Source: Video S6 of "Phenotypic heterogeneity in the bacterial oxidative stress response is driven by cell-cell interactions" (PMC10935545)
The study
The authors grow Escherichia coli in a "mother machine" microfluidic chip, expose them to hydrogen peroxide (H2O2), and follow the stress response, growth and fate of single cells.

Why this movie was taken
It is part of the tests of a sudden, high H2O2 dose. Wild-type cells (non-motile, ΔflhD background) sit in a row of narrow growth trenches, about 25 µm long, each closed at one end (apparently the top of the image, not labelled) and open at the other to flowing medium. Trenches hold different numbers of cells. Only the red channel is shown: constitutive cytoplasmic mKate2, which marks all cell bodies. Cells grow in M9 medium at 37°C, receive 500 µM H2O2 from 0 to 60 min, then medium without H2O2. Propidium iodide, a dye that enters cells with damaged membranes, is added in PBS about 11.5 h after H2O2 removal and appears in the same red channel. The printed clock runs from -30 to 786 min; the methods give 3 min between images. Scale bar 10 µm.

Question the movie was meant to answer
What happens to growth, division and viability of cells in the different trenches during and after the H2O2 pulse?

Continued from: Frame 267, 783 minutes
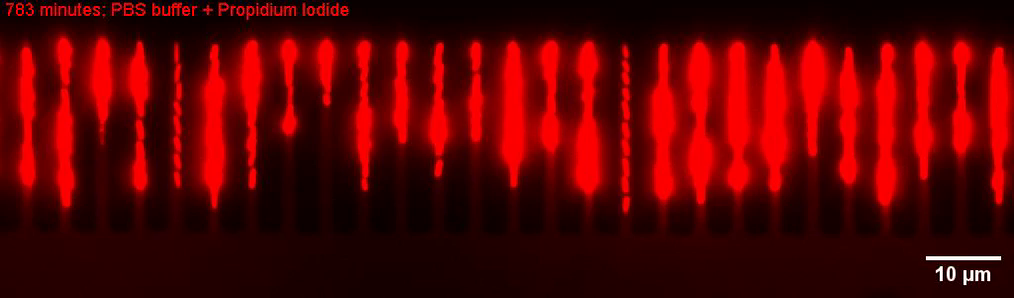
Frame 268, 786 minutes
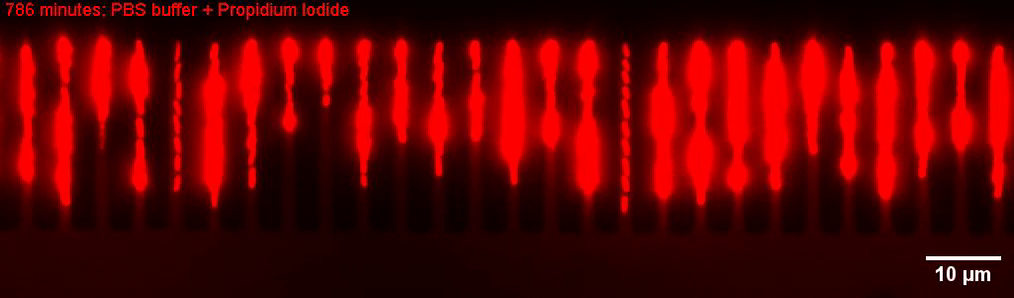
The propidium iodide verdict holds: three minutes later, the two regrown clones still exclude the dye along their length, while strongly stained cells remain in every other file. The survivors stay thin, dim and divided into distinct rods, so their envelopes are still intact barriers. PBS offers no nutrients, so their nearly constant length says nothing about growth capacity.

The dye pattern is largely the same, but the saturated area grows by about a quarter and a few weakly stained stretches narrow, so dye is probably still accumulating in permeable cells. The outer cell of the two-cell file remains narrow and weakly stained. It may be dormant or dead with an intact membrane, and only regrowth in medium could tell.

In this movie, 2 of 27 lineages recovered, each from the deepest cell: one in a packed trench and one in a trench that was partly filled when H2O2 arrived. The position fits outer siblings scavenging H2O2 for those behind them. Since most packed files failed, chance differences in defence or damage probably mattered too, and two survivors cannot prove shielding.

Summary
Each trench holds a lineage whose growth pushes relatives toward the opening. Before treatment, the cells elongated and doubled in about 50 minutes. H2O2 stopped elongation within 3–6 minutes in every file, while some committed cells still divided, suggesting direct metabolic inhibition rather than an SOS division block. OxyR-induced AhpCF and catalase probably came too late.

In two files the deepest cell began elongating about 60–80 minutes after removal. By 240 minutes regrowth was clear, and it diluted their mKate2. By about 291 minutes the arrested siblings had washed out, and both trenches were repopulated. These clones then grew with doubling times of about 32–39 minutes, faster than before treatment, and kept shedding cells, some unusually long.

No other lineage regrew. Many arrested cells kept mKate2 for hours, while others emptied one by one, at the closed end as well as near the opening. Small bodies that appeared at two open ends after 720 minutes were probably newcomers, not regrowth. By 783 minutes, propidium iodide strongly stained cells in every other file but was excluded from the two clones.

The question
The movie answers growth and fate clearly, but protection by neighbours only partly. All files arrested (15–51 minutes), 2 of 27 regrew (first detectable at 120–153), and only those two excluded propidium iodide throughout (783–786).

One survivor came from a packed trench. The other was partly filled, about 13–14 µm long when H2O2 arrived. That is 1 of 19 long files and 1 of 8 shorter files, so occupancy did not predict survival here. Regrowth from the deepest cells still fits local scavenging by outer siblings, but two cases cannot establish it. Some weakly stained arrested cells remain of uncertain viability.

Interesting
1. Each recovery began in the single cell at the closed end. Outer siblings may have lowered its H2O2 dose, or old-pole mothers may differ physiologically. The position is clear; the cause is uncertain. Test with an H2O2 sensor, scavenging-deficient outer neighbours, and many more trenches.

2. Arrested siblings lost mKate2 at very different times, between about 198 and 760 minutes, some in one or a few frames and others over an hour or more. Envelope failure may be a slow consequence of lost energy or maintenance. I am confident the losses are staggered and are not dilution, but less sure that they mark the moment of death. Test with a non-toxic permeability dye present throughout, plus a membrane-potential reporter.

3. One recovered clone produced a cell about 10 µm long near 537 minutes and another of about 6 µm near 561; later its cells reached only about 5 µm. Septation may lag for some generations after repair, through residual SOS or an inherited defect. Confidence is moderate that the longest is a filament, low on the cause. Test with SOS and FtsZ reporters, sulA mutants and untreated lineages.

